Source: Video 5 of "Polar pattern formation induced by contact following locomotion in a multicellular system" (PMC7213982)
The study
The authors ask how short-range interactions between individual migrating cells relate to the movement of a whole population. They use KI cells, a mutant strain of the social amoeba Dictyostelium discoideum that lacks all chemotactic activity and does not aggregate when starved.

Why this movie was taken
It is one example from a low-density assay of encounters between pairs of cells. Starved KI cells were scraped from a plate, placed sparsely on non-nutrient agar, sandwiched between agar and glass, incubated for about one hour at 21°C and filmed by microscopy. The view is a single cropped panel in greyscale that looks like phase contrast (the methods do not name the optics for this assay); no fluorescent marker is shown. Images were taken every 15 s; the clip covers 10.25 min and plays at 153 times real time, with each image repeated over several movie frames. Scale bar 50 µm. No clock is printed.

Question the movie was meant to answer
How do two KI cells move and behave before, during and after they come into contact?

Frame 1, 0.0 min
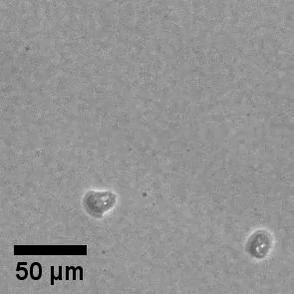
Two starved Dictyostelium amoebae sit alone on non-nutrient agar, each a motile unit that crawls by polymerising actin into protrusions at the front while myosin II contracts the sides and rear. In wild-type starved cells, pulses of cAMP read by G-protein-coupled receptors would orient that machinery and draw the cells together. KI cells lack chemotaxis, so any meeting should depend on self-generated wandering, and any coordination afterwards most likely on touch, through adhesion molecules or mechanical contact. The experiment therefore asks whether contact alone can change how a cell polarises and moves: the partners might adhere, repel, ignore each other, or one might follow the other.

At this moment the cells are in the pre-contact state, with their centres roughly 110 µm apart, about five cell lengths, and no protrusion bridging the gap. Both are about 20 µm across, probably spread somewhat by the agar overlay. One cell is visibly asymmetric, with a broad, smooth, rounded margin on the side away from its partner, granules or vesicles gathered toward the other side, and a notch in its outline. This suggests a front–rear axis, but a single frame cannot give its direction. The partner is more compact and oval, with no obvious leading edge.

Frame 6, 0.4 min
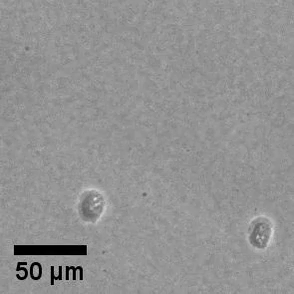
Both amoebae are now crawling under their own polarity, and neither is heading for the other. The asymmetric cell has pulled in the granule-rich lobe that faced its partner, while its smooth margin advanced on the opposite side, carrying the cell centre about 5 µm away. This supports reading the smooth margin as the front. Actin polymerisation probably pushes that edge while myosin II contraction draws in the rear, leaving a more oval cell with a small corner where the notch was.

The partner, which had no obvious front before, has moved about 8 µm, roughly sideways to the line joining the cells. It now has a pale, granule-poor zone at its advancing end with granules behind, as expected if a dense actin meshwork excludes organelles from the front.

The gap remains more than 100 µm, so contact cannot explain these movements. The headings fit independent wandering, though so short an interval cannot exclude weak long-range cues.

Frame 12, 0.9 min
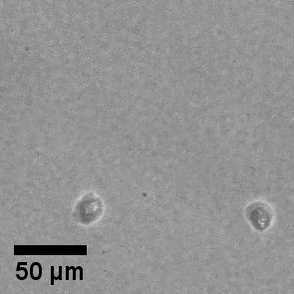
The two amoebae now differ in how firmly they are polarised. The partner cell keeps a single front and has crawled another 11–12 µm along its earlier heading, at a steady rate of over 20 µm/min. Its granule-poor front has broadened into a wide cap, while bright vesicles sit in the tapered rear. Actin assembly is probably confined largely to this cap, with myosin II contraction narrowing the back. The cap now bulges toward the side facing the other cell, which could start a turn but is equally compatible with ordinary side-to-side variation in a broad front.

The other cell shifted only about 3 µm. It lost the small corner on its outline and extended a pale lobe on the side away from its partner, suggesting that its protrusive activity is still moving around the edge.

Their centres remain nearly 120 µm apart, so this difference arose without contact. The partner's persistence shows that a KI cell can sustain a front without its neighbour's touch.

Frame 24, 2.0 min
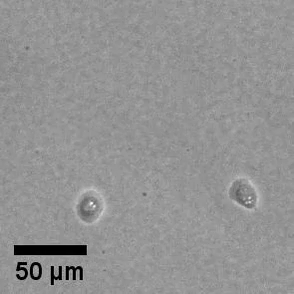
The partner cell is turning by biasing the front it already has. The bulge on the side facing the other cell has become the leading edge, so the earlier bulge did begin a turn. Over this minute the cell crawled about 19 µm, its heading swinging gradually toward its neighbour's side without a pause. The broad, granule-poor front persists while bright vesicles stay in the narrow tail, which swings round behind it. Actin assembly has probably shifted along one flank of the front, with contraction keeping the rear in place.

The other cell briefly held its pale lobe, then withdrew it and became a compact oval that moved only 1–2 µm. It is not fully symmetric: a granule-poor rim stays visibly wider on one flank, facing across the line that joins the cells, for most of the minute. That may be a weak, standing front bias that does not yet produce locomotion.

The cells' centres are now about 105 µm apart, almost entirely through the partner's movement. The partner's latest heading still misses its neighbour by roughly 45°, so a spontaneous turn remains the simplest explanation.

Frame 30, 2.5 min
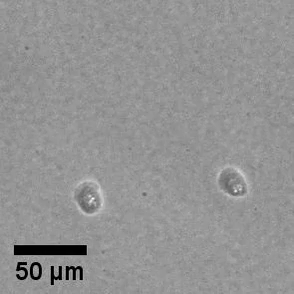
The previously idle amoeba is now turning its weak asymmetry into a working front and starting to crawl. It first pushed out a pale lobe, on the flank away from its partner and beside the side that had kept the wider granule-poor rim, with little movement of the cell body. Within the next 15 s the lobe merged into a broader granule-poor front over that rim, the vesicles lay toward the opposite end, and the cell centre moved about 4 µm, giving 5–6 µm over the interval. Probably one actin-rich patch, favoured by the existing bias, outcompeted other sites on the cortex and myosin II contraction began to draw in the rear. Whether this front will last is not yet clear.

The partner cell kept its front and covered about 11 µm, still over 20 µm/min, with vesicles held at the rear. Its turn has stopped: its heading misses the neighbour by roughly 50°, which weakens any idea that it was homing.

The new front points roughly across the line joining the cells, whose centres remain about 100 µm apart, so spontaneous polarisation without contact is the simplest explanation.

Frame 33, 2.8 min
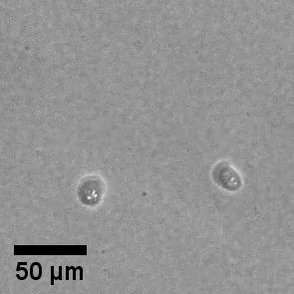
The newly polarised amoeba has turned its first front into sustained locomotion. Over 15 s its rear drew in about 5–6 µm while its front advanced about 4 µm, so the cell moved about 5 µm and became shorter and rounder. Rear retraction, probably driven by myosin II, is now keeping up with actin assembly at the front. The vesicles stay in the back half behind a granule-poor cap. That cap extends onto the flank facing the partner, opposite the initial lobe, so the front is still shifting sideways.

The partner cell crawled another 6 µm or so along the same heading, with its vesicles still in the rear.

The cells' centres are now a little over 90 µm apart, and both cells are closing the gap for the first time. Their tracks converge, but neither aims at the other: the partner's heading misses by about 50° and the newly polarised cell's by about 70°. Crossing independent paths can explain this without homing.

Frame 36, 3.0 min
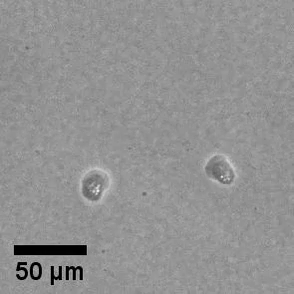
The newly polarised amoeba is keeping its front but building it out on the flank facing its partner, and it has begun to steer that way. A pale, granule-poor lobe now bulges from that front flank, with a shallow notch where it meets the darker cell body, and the vesicles remain in the back half. Actin assembly has probably become concentrated on this flank. The cell moved about 4–5 µm in 15 s, its heading swinging by roughly 20° toward the lobe, as expected if the body is being drawn toward the most active part of the front.

The partner cell crawled nearly 7 µm with its vesicles packed in the rear. Its front has widened and formed a blunt corner on the side toward its neighbour, much like the bulge that preceded its earlier turn, but its own heading has not changed.

The cells' centres are now about 87 µm apart, and each heading still misses the other cell by roughly 50°. Both fronts are biased inward, but without contact, and with only one small turn, chance protrusion remains the simpler explanation.

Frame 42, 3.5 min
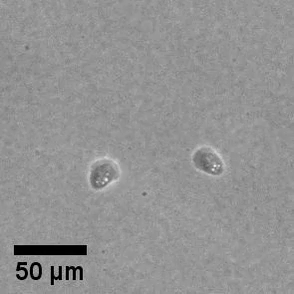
Both amoebae have folded their inward-biased protrusions into a single working front. In the recently polarised cell, the pale lobe facing its partner has merged with the original front into a broad, granule-poor cap. Vesicles stay behind it and the rear keeps drawing in, so the cell covered about 10 µm in 30 s, at most modestly deflected toward its partner. Lateral actin assembly has probably widened the front rather than replaced it.

The partner cell has lost the blunt corner on its front and become a smoother oval, its long axis swung slightly toward its neighbour. Vesicles still mark its rear. It also moved about 10 µm, a little slower than before, so the corner seems to have contributed to a gentle turn without a new front forming.

The cells' centres are now roughly 72 µm apart, closing quickly, but each heading still misses the other cell by about 45°. With no contact yet, converging independent tracks remain sufficient; weak distant influence is not excluded.

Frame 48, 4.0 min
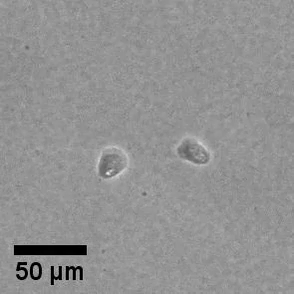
Both amoebae are keeping a single front and cycling between protrusion at that front and catch-up by the body, which carries them toward each other's paths. The partner cell first pushed out a granule-poor lobe, separated from the granular body by a shallow crease. Within 15 s the body flowed in behind it, leaving a longer cell with a blunt corner on its leading side. It covered about 12 µm, back to roughly 24 µm/min. Its rear vesicles look duller and more ring-like, which could be a focus change, so I would not infer their loss.

The other cell moved about 10 µm. A corner on its inward flank was absorbed into a broad, smooth cap, while its vesicles gathered at the narrowing rear, as expected if myosin II contraction is keeping pace with actin assembly.

The cells' centres are now about 56 µm apart, with roughly 35 µm of open agar between their edges. Each heading still misses the other cell's current position by about 40–45°, so converging independent tracks still suffice.

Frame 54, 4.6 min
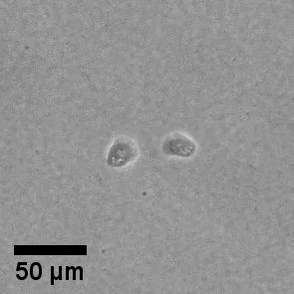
Both amoebae keep crawling with the fronts they already had, and one is now turning toward the other before any contact. The partner cell first drew in its rear and became more compact, losing the crease behind its front lobe. It then lengthened again as its granule-poor front pushed ahead, with vesicles still in the back half. Its long axis has swung almost in line with its neighbour, and its heading now misses by only about 25–30°. Actin assembly has probably shifted toward one side of the existing front, as in its earlier turn.

The other cell also covered about 10 µm. Its pale cap now wraps onto the flank facing the partner, but its heading still misses by roughly 40°, so it has not been steered. Its vesicles have spread forward from the tight rear cluster.

Only about 16 µm of agar separates the cells. A short-range cue could explain the partner's turn, but it turned similarly from far away, so chance reorientation is still sufficient.

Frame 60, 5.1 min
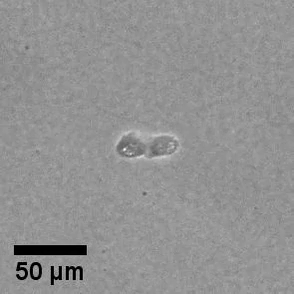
The two amoebae have now met, and both slow as they touch. Each was still advancing when about 6 µm of agar separated them: the partner covered roughly 6–7 µm in 15 s, almost straight at its neighbour, and the other cell nearly 6 µm along its oblique path while a corner formed on its facing flank. Over the next 15 s they came to lie end to end, their centres about 23 µm apart. The partner moved only 4–5 µm and the other cell about 2 µm.

The partner meets its neighbour with its established front, its vesicles still at the far end. The other cell touches with a flank that has become a blunt, granular lobe; its broad pale cap has shrunk to a small remnant beside the junction, with vesicles along the opposite side. Contact probably blocks or suppresses actin-driven protrusion there, though simple collision would also slow them. The abutting edges do not yet show adhesion.

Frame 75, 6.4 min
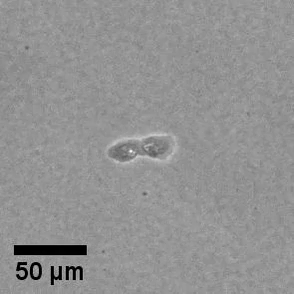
The two amoebae most likely slide past each other, each keeping its front–rear axis, and end up rear to rear but still joined. They first pressed together along a sharp shared border, and pale lobes appeared at its opposite ends. The border then swung oblique as each cell extended along the other's flank, and within about 45 s of touching they lay side by side. By 6.4 min they have apparently swapped places. The other cell points outward with a broad, granule-poor cap and the partner, in the opposite direction, with a tapered end, while vesicles in both lie toward the junction. Their outline was hard to separate at closest approach, so a mutual reversal is less likely but not excluded; it would need both cells to move their vesicles to the opposite end within about 30 s.

Actin assembly probably shifted to the free edge beside each contact, steering the fronts around the obstacle. The suppression I suggested at 5.1 min was at most local and brief. Each outer tip has advanced by only a few micrometres in the last 15 s, and a narrow bridge still joins the rears, consistent with adhesion or with incomplete separation.

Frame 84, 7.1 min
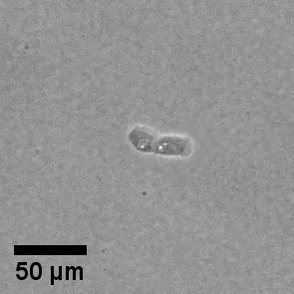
The two amoebae stay joined and now begin to travel the same way, because one of them abandons its outward direction. The broad-capped cell leads: its front advanced 10–11 µm in 45 s, slowly at first and then at nearly 18 µm/min, with vesicles kept at the rear beside the junction.

The other cell, probably the original partner, is giving up its outward axis. It pushed out a pale lobe on one flank while its tapered far end drew in by about 14 µm. That lobe has since broadened and now extends toward the leader's side. Actin assembly has probably moved to this flank while myosin II contracts the old tip.

The narrow contact survived this movement and the centres remain about 22 µm apart, which favours adhesion over incomplete separation. In other work, dispersed KI-5 cells also join end to end and move in tandem, and their travelling bands form even when calcium-dependent adhesion is blocked (PMC3725511). The follower's vesicles still lie near the junction, so it may be partly towed rather than fully repolarised behind the leader.

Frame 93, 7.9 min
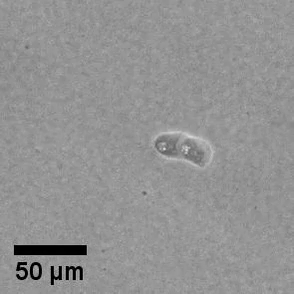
The two amoebae now crawl as a head-to-tail pair, and the follower has repolarised behind the leader. Its bright vesicles, beside the junction at 7.1 min, now lie at the trailing end. Its pale flank lobe has spread into the leader's rear and then smoothed out, turning the narrow bridge into a broad contact. The follower's trailing end advanced about 18 µm in 45 s and the leader's front about 14 µm, so the pair shortened by 3–4 µm. A cell that gains on its leader is unlikely to be only towed: the follower has probably rebuilt an actin-driven front against its neighbour's rear, with myosin II contracting its former tip. The pair moves roughly as fast as the lone partner did, so joining has not slowed it.

The leader keeps its vesicles at its back and has widened and skewed its granule-poor front. In the last 15 s its half of the pair starts to bear off to one side, while the follower keeps going straight.

In other work, TgrB1 and TgrC1 mediate head-to-tail alignment and polarisation of Dictyostelium cells (PMC6345914); this movie cannot identify the molecules, or separate a contact signal from mechanical pull.

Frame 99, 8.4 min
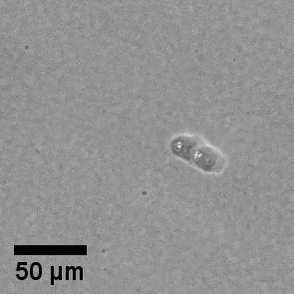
The leader is turning, and the follower stays attached but has not yet taken up the new direction. The leader's body now moves about 20–30° to one side of the follower's heading, while the follower continues on nearly its old line. Both ends of the pair still advanced about 11 µm in 30 s, just over 20 µm/min, and the pair has almost stopped shortening, so the follower is now matching the leader's speed. Because the leader moves off to the side while the follower pushes straight on, the pair's axis has turned by about 15°.

The leader's skewed front has rounded into a granule-poor cap at its tip, probably as actin assembly became centred on the new heading. Each cell keeps its vesicles at its own rear, and the follower has a pale zone against one side of the leader's back, consistent with an active front there.

The mismatch in heading suggests two separately polarised cells rather than one rigid unit: contact holds them together, but the leader's turn has not been copied at once. Adhesive pull or a contact signal could still bring the follower round.

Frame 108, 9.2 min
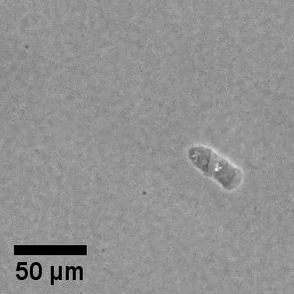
The follower has now turned onto the leader's course, so the two amoebae migrate in line as a head-to-tail pair. Over this interval the follower's heading swung by roughly 25° and came to match the leader's, some 30–45 s after the leader made the same turn. The pair's axis and its direction of travel now agree. A delayed copy of the leader's turn is what following predicts, although a cell pulled round a bend by its neighbour could show a similar lag.

The leader's tip advanced about 16 µm in 45 s and the trailing end about 14 µm, so the pair moved at about 20 µm/min and lengthened by 2–3 µm. The trailing end slowed midway, as expected if each cell runs its own protrusion–contraction cycle while adhesion limits their separation. The leader's pale cap thinned as its granular body moved forward, then rebuilt and broadened. A pale band now crosses almost the full width of the junction, where earlier the pale zone lay along one side. It is probably the follower's actin-rich front, although overlap with the leader's rear could look similar. Vesicles remain at the rear of each cell.

Matching polarity favours active contact following, but the frames cannot separate adhesion-triggered signalling from traction passed through the contact.

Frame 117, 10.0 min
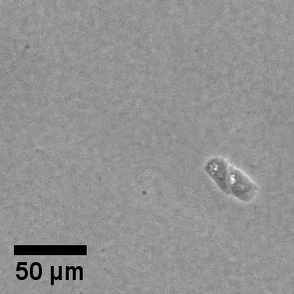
The follower is renewing its front against the leader's rear, and the head-to-tail pair keeps migrating. At 9.7 min a pale, granule-poor lobe bulged at one side of the junction. By 10.0 min the follower's granular body had filled that side, leaving a sharp, oblique border and stretching the follower slightly along the leader's flank. Actin assembly probably moved to that side of its front before the body flowed in behind, the same protrude-and-catch-up cycle the cells used when alone. The lobe appears to belong to the follower, which supports my reading of an active front there and weakens simple towing.

Both ends of the pair advanced about 14 µm in 45 s, but not together. At 9.7 min the leader's pale cap had thinned and its tip gained only about 3 µm in 15 s while the trailing end gained 5 µm, so the pair was briefly compressed. The leader's cap then re-formed, skewed to the same side as the follower's lobe, its tip jumped ahead by about 6 µm and the pair regained its length. A follower that presses on while its leader stalls is not simply being pulled. Both cells keep their vesicles rearward. The oblique contact could precede a shift toward side-by-side crawling, but so far the pair's heading has hardly changed.

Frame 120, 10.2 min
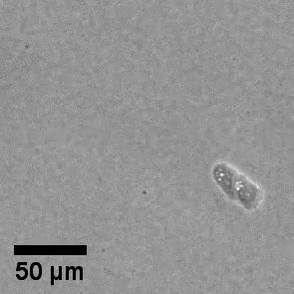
The head-to-tail pair keeps migrating without a break, and the oblique contact has not become side-by-side crawling. Both ends of the pair advanced about 6 µm in 15 s, roughly 24 µm/min, along nearly the same heading. The leader's granular body has flowed into the side where its pale cap was skewed, while a new granule-poor rim has formed across the tip and toward the opposite flank. Actin assembly has probably shifted across the leader's existing front, correcting a sideways bias rather than steering a turn.

The follower holds its long flank against the leader's rear, and each cell's vesicles remain rearward, so both polarities persist.

The clip ends about five minutes after first touch, with over two minutes of sustained contact following. In these KI cells, coordination appeared only after contact, so classical chemotaxis is not needed for it. Whether adhesion signalling or traction aligns the follower remains open, and one pair cannot show how often this outcome occurs.

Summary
Each starved KI amoeba drives its own movement: actin assembly probably pushes a granule-poor front while myosin II contraction draws in the vesicle-rich rear. From 0 to 4.6 min the cells polarised independently. The partner kept one front from about 0.4 min and crawled at over 20 µm/min, turning by shifting activity along that front. The other cell wavered, held a weak one-sided bias, then began to crawl near 2.5 min. Both headings bent gradually inward from about 3 min, and the cells touched at about 5.1 min, slowing briefly. They then most likely slid past each other and by 6.4 min lay rear to rear, still joined by a narrow bridge. From 7.1 to 7.9 min one cell, probably the original partner, gave up its outward axis, extended a lobe toward the other's rear and moved its vesicles to the new trailing end. The head-to-tail pair then migrated at roughly 20 µm/min. Near 7.9–8.4 min the leader turned by about 20–30°; the follower kept its old heading for 30–45 s, then made the same turn. The pair was still intact at 10.2 min.

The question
Before contact, two KI cells wander on separate headings; on contact they slow, rearrange and stay attached; afterwards one follows the other. The movie answers this clearly for this pair. Frames at 2.5 and 4.6 min show independent polarity, 5.1–7.1 min the encounter, and 7.9–10.2 min head-to-tail migration with each cell's vesicles at its own rear. The answer is partial in three respects: cell identities through closest approach are inferred, the gradual inward turns before contact cannot exclude a weak or short-range cue, and no frame shows the adhesion molecules or the signal. One pair cannot show how common this outcome is. Elsewhere, 37 collisions between KI cells usually reduced the angle between the two headings and often left a two-cell cluster, though some cells passed by each other (PMC13710842). The study's own low-density movie (Video 4) also shows a pair that stays head to tail for about 15 min.

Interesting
1. Touch did not immediately align the cells: about 2–3 min and a rear-to-rear state preceded following. Alignment may require a particular contact, such as front against rear. Moderately sure of the delay; the cause is a guess. Test: image an actin marker in many encounters and relate contact geometry to alignment time.

2. The initially hesitant cell probably became leader, while the persistent cell repolarised. Earlier persistence may therefore not decide leadership; front strength at separation might. Low confidence, given one pair and identities inferred through closest approach. Test: mix two differently labelled KI populations and score leaders against prior motion.

3. The follower copied the leader's turn only after 30–45 s, pale lobes recurred at the junction, and it pressed on when the leader stalled near 9.7 min. It probably generates its own propulsion and is steered by the leader's rear. Fairly sure it is active; unsure whether a contact signal or pull steers it, because a towed cell could also lag. In sampled frames the tgrB1-null population (Video 7) shows no dense travelling band like that of the KI cells (Video 2), which fits a role for TgrB1 but does not show pairs. Test: film pair encounters of tgrB1-null cells, and use a LimE reporter with traction force microscopy to measure the lag and the force at the junction.

